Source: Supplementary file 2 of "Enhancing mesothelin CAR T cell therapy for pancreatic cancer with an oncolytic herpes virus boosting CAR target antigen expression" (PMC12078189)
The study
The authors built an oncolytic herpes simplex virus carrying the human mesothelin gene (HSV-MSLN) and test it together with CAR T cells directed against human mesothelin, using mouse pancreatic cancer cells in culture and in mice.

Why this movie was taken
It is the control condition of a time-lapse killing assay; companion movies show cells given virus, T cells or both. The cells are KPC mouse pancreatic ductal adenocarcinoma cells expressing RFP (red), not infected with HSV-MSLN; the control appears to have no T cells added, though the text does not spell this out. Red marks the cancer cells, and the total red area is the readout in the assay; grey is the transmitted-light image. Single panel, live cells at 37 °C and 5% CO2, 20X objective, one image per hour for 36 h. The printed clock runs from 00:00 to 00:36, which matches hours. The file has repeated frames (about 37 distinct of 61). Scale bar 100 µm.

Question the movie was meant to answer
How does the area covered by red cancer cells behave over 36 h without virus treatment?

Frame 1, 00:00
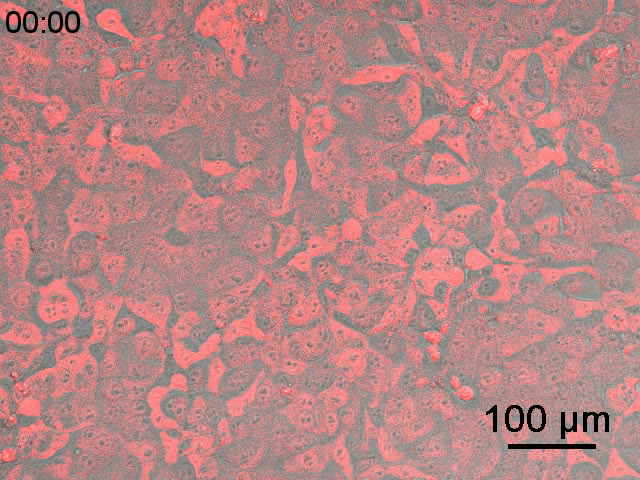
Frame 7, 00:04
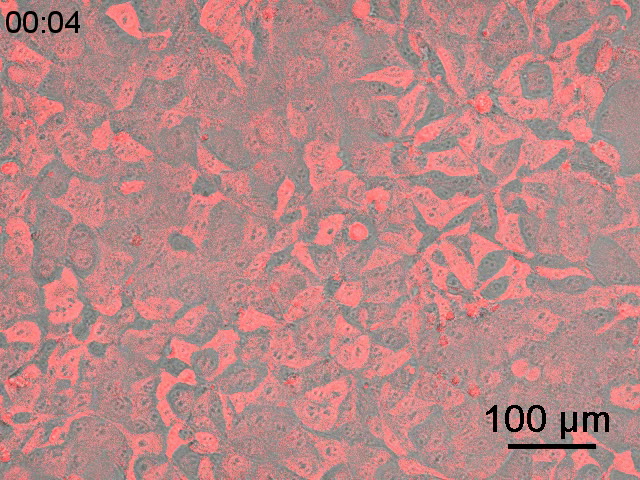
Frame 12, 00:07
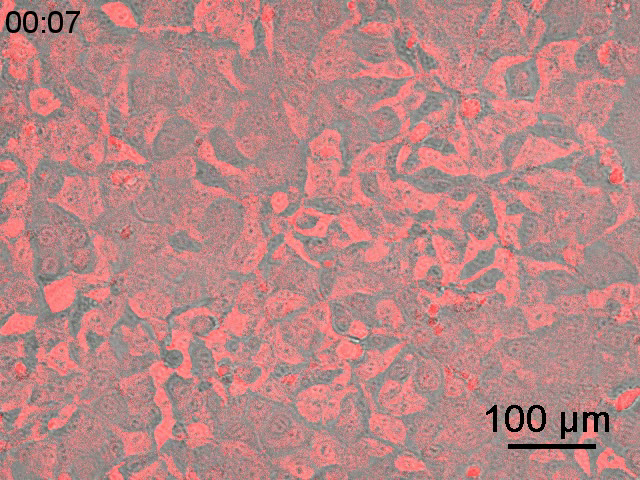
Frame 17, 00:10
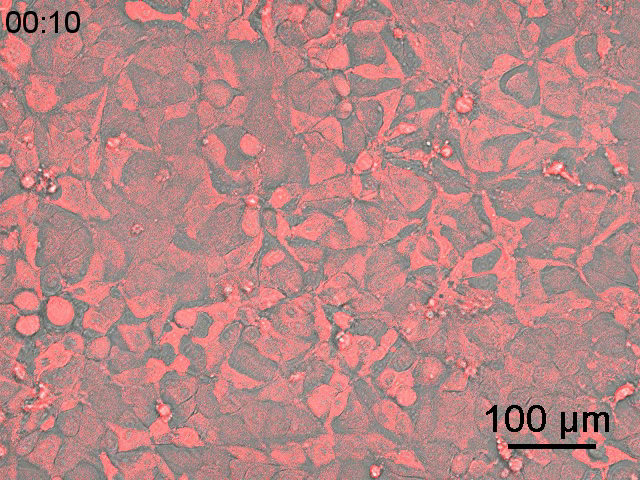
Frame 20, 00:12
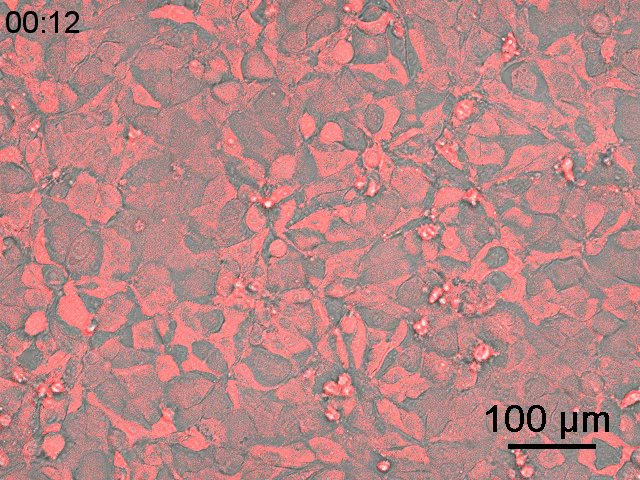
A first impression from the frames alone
RFP-low cells become rounded islands inside RFP-high rings and then lose the ring. Seen: in the same area, angular RFP-low cells, some with visible nuclei, lie between RFP-high cells in the first hours. By 12–14 h two smooth RFP-low ovals sit within RFP-high cytoplasm; by 17–18 h one is enclosed by a nearly complete ring. The ring is less complete by 21–22 h, when the interior shows more speckled RFP. Continuity of the exact cells is not proven. Inference: RFP-high neighbours may wrap or squeeze RFP-low ones and later release them, a reversible encirclement rather than engulfment with death. Differential cortical tension or partial cell-in-cell invasion could do this; a vacuole or an overlying lamella is an alternative.

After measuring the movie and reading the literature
One dim cancer cell briefly ringed by neighbours
In one untreated mouse pancreatic cancer culture, two dim-red cells sat in pockets among bright-red neighbours from the first hours, and one of the two rounded up inside a near-closed ring at about 18 hours and was less enclosed at 21-22 hours; why this happens, and whether the cells lie side by side or one inside another, was not tested.

What cannot be said comes first. Without depth images, contractility markers or sorted mixes, this movie cannot show whether bright cells squeeze dim ones, whether red level matters, or whether one cell was inside another.

What is seen is small. Two dim-red cells sit among bright-red cells in the untreated culture, and both have visible nuclei or nucleoli in the first hours (2 of 2). The lower cell is already wrapped by one C-shaped bright cell at 1 h, so enclosure does not begin at 12 h. The upper cell lies between at least two bright cells at 2-8 h. Rounding holds for 1 of 2: the upper pocket's circularity is 0.50 at 8 h, 0.90 at 12 h and 0.88 at 18 h, while the lower one fluctuates without trend. Opening also holds for 1 of 2, since the lower cell is lost after about 17 h. Coverage of the upper rim is 0.94 at 18 h and 0.75 at 21-22 h, but it was also 0.75 at 9 h, and the other ray measure gives 0.81-0.82 late and 0.88 at 24 h. A single wrap-and-release event is therefore not sharply defined.

The ovals are physical, with edges in transmitted light at 12-18 h. A vacuole is unlikely given the earlier nucleoli and a quite different vacuolated cell in another movie. The same cell through 26 h is inferred: focus changes at 9 and 19 h and a 25 px jump at 20 h intervene.

The late reddening is less trustworthy. Haze reduction was applied, and red dips beside bright cells in all five panels. Dark patches brighten with width, and this pocket widened. Yet it was darker than width-matched patches until 16 h and not after 22 h, so a real change is not excluded.

Looking further, 13 other sites in this movie and 10 crops from four others gave no clear repeat. The detector is weak and those wells carry virus, T cells or both. File 7 only repeats the five panels.

The best account is crowding and movement in a monolayer. The paper uses the movie only for total red area. The nearest opened work traced entosis in adherent MCF7 cells, with 4 of 13 inner cells leaving alive; BxPC-3 pancreatic cells do likewise. What is left is one uncontrolled KPC example of a familiar kind.

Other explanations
(1) Cell-in-cell entry and exit, about 15%. For: smooth near-complete ring at 18 h, then opening; live exit is published. Against: at least two cells bordered A early, no crescent nucleus or wide vacuolar space seen. Not excluded without z. (2) Bright lamella above or below making an apparent ring, about 10%. For: single plane, focus changes. Against: transmitted edges coincide with red edges. (3) Vacuole or gap, about 5%. For: smooth oval without a clear nucleus late. Against: nucleoli at 2-8 h; the vacuolated cell in file 3 has several sharp holes that merge. (4) RFP-dependent interface tension, about 5%: untested. Separately, the late red speckle in A is probably mostly haze reduction plus widening (about 60%). For: red falls beside bright cells and recovers by 12-15 px in all five panels; enclosed-patch red rises with radius (20 at 7-9 px, 45 at 11-13, 55 at 15-17); A widened from about 10 to 18 px. Against: A was darker than width-matched patches until 16 h (percentile 0.01-0.14) and later not (0.5-0.86 from 22 h), so width does not explain all of it.

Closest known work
Nearest: PMC5624876 (opened), time-lapse of entosis in adherent MCF7/A431; an outer-cell protrusion encircles the inner cell and 4 of 13 traced inner cells exited. Same: encirclement and live release in an adherent carcinoma layer. Differs: proven cell-in-cell. PMC7563411 (opened): spontaneous entosis in adherent BxPC-3 pancreatic cells, inner cell may survive and leave; human line. PMC5282066 (opened): interface contractility rounds misspecified clones and eliminates single cells in fly discs; differs in cause and outcome. PMC7452867 (not opened, abstract only): entotic figures in human pancreatic cancer. Left as new: one uncontrolled example in mouse KPC cells, with neighbours differing in RFP and planar contact likely but unproven.

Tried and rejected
Threshold areas for A at frames 4-9 and 35-40 merged with the dark network and are not used. Nearest-peak rows for frames 4, 5, 9 and 12 were 9-17 px off A and are discarded. Hole counts as a frequency: insensitive and contaminated. High-pass simulation: illustrative only, as the real filter is unknown. Left-side pale cells with concentric outlines are not ringed by one bright band. Of 13 further sites in the main movie, the dark pockets at (102,133) and (327,167) are bordered by bright cells for a while but were not followed as one nucleated cell through ring and release. "Ring forms after 12 h" and "both islands lose the ring" are dropped.

